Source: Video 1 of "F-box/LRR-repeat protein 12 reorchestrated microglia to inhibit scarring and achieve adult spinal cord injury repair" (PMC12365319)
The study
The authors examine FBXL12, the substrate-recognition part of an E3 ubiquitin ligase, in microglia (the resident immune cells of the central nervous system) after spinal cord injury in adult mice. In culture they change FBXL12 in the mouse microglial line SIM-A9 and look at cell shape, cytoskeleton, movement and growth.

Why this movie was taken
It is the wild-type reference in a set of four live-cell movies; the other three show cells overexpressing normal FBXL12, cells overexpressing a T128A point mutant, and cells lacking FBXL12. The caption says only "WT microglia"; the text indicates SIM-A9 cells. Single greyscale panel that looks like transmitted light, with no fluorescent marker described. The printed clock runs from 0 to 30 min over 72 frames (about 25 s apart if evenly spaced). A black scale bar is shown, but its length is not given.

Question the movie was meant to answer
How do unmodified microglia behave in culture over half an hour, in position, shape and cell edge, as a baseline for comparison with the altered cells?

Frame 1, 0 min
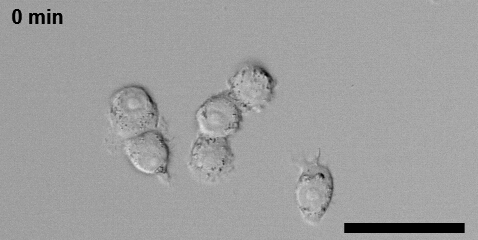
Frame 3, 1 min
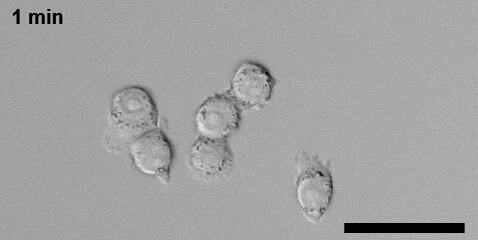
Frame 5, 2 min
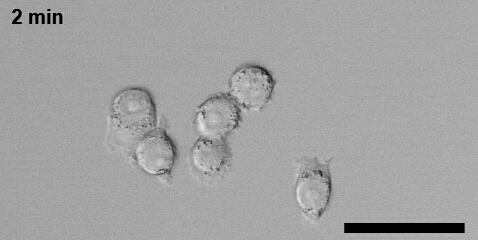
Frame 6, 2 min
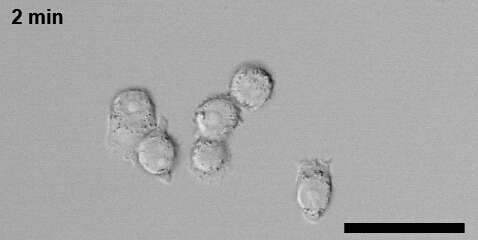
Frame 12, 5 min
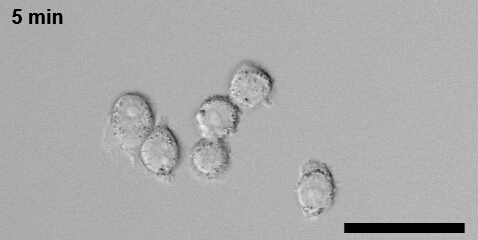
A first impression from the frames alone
The upper pair cell's travel looks like its rear being pulled into ground it already covered, with little advance of the front. Seen: the rear edge and nucleus move by most of a cell diameter until about 24 min. The far limit of the faint sheet seems to move only a small fraction of that, so the cell shortens from a long spread shape to a compact disc. The body stops and edges back about when the sheet is used up. Inference: this may be one long retraction half-cycle onto an adhesive footprint laid down before filming, powered by contraction, and not steady crawling with continuous front extension. It would explain both the steady pace and the abrupt end, and it changes what 'travel' means in this baseline. The notes describe an anchored front but still count this as sustained polarised travel. The sheet edge is faint, so the comparison is approximate.

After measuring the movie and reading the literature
Microglial cell pulls itself into its own sheet
In this half-hour film one of six microglial cells draws its back and nucleus forward by about two thirds of a cell width into a thin front sheet whose outer limit moves far less, although that sheet keeps ruffling all the while.

A crawling cell usually pushes its front out and brings its rear in. The first reader suspected that the upper cell of the pair in this wild-type microglia movie mostly did the second. For this one cell of six the pixels agree, with an important correction. What drives it (contraction, adhesion, an older footprint) cannot be tested in unlabelled film.

Kymographs along the travel axis show rear rim and nucleus as parallel slopes. The rear covers 31 px by frames 55-60 and slips back about 2.5 px; the nucleus covers 30 px. The compact cell is about 45 px wide, so this is about 0.7 of a diameter. The outer sheet limit changes by 1-5 px in the clearest columns and about 7-11 px farther left, mostly in the first half. At higher thresholds the left columns read a larger advance, but they lose the faint sheet early; the front numbers are therefore approximate. Away from the neighbour, the outline falls from 2191 to 1655 px; at most 305 px lie on new ground while 785 px of old ground are given up. Drift is excluded: the other five cells show no downward motion in frames 1-35.

The correction concerns the front, which is not passive. Ruffles repeatedly brighten at the sheet limit and move toward the body at 1-2 px per frame in most bands, while a background strip gives nothing and the rear edge is recovered. So the front seems to work nearly in place while the rear is drawn in. The reader had set repeated front extension as a refutation; it is met for activity and early local advance, not for sustained net advance.

The stop near frame 58 coincides with the body nearly filling the sheet. But a fringe appears on the upper and upper-right side from about frame 46, so changing polarity explains it equally well. The neighbour does not tow in frames 1-35: its nucleus moves -0.08 px per frame vertically against +0.65. Later towing is not excluded.

The pattern does not clearly repeat. The neighbour's own front advances, and in two mutant cells and one knockout cell the front follows or leads. Overexpressing cells have no sheet.

The paper uses these movies only for statements on motility; Figs 3 and 6 and the legends do not measure front and rear. The nearest known work is rearward waves during microglial runs; rear-driven Dictyostelium and soma pulling in Schwann cells are related. This is one cell's ordinary rear-dominated phase: real, useful as a caution about 'motility' in this baseline, of modest interest.

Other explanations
1. Pure contractile retraction onto a passive footprint (about 10%). For: near-fixed limit, shrinking outline. Against: rearward ruffles and early local advance. 2. Towing by the lower neighbour as main cause (about 5%). For: the cells stay in contact, and the neighbour moves down after frame 35 (nucleus +0.36 px/frame in frames 36-58). Against: in frames 1-35, about half the travel or more, the neighbour's nucleus moves -0.08 px/frame vertically while the upper nucleus moves +0.65; speeds of the two are negatively correlated (r = -0.53, one pair, smoothed); the upper cell stops while the neighbour continues at +0.42. The neighbour does shift sideways (+0.3 px/frame in x), so mechanical influence is not excluded. 3. Stage drift or focus change (under 2%): five other cells do not share the motion. 4. Real front advance missed because the sheet is faint or hidden (about 8%): the limit is stable at three thresholds only in x 126-132, where the early frames are partly covered by the neighbour; left columns are threshold-dependent. STOP: sheet used up, or polarity shifting to the other side (fringe from about frame 46), or both; one event cannot separate them.

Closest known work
Nearest: PMC6705860 (opened, passages): crawling cultured microglia with peripheral ruffles (~6 s) and dorsal actin waves every ~2 min that start behind the leading edge and travel toward the nucleus at ~2.5 um/min while the cell moves the other way. Same: microglia, activity moving from front to body during a run. Differs / left as new: in the passages read, no front limit held nearly fixed while the rear consumes the sheet; here that is one cell, and 25 s sampling cannot resolve 6 s ruffles. PMC5863766 (opened, passages): rear-driven start of migration in Dictyostelium facing a repellent, both margins tracked, myosin II at the rear. Differs: organism, cue, seconds. PMC3522601 (opened, passages): Schwann cell leading front pulls the soma forward via myosin II. Differs: long process, not a broad sheet. PMC4848558 (opened, passages): monocytes alternate between fan-like and compact forms. Differs: low adhesion, fluttering. PMC6427835 (opened, passages): actin/myosin contraction retracts microglial lamellipodia in phagocytosis. Search only: PMC7380942, PMC6863396, PMC9395190, PMC11790904.

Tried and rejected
Drift (five other cells do not share the motion; background pattern, which may be camera-fixed, shifts 0.3 px or less). Spliced frames (brightness flicker only). A passive front (rearward ruffles with null background control). Neighbour towing in frames 1-35. My earlier 'weak repeat' in a mutant cell, withdrawn: its front moves about two thirds as far as its rear. Genotype comparison (too few cells). Front line in the left columns at high thresholds (unstable). Microns (scale bar length not given). Not possible here: contraction, adhesion or pre-filming history.

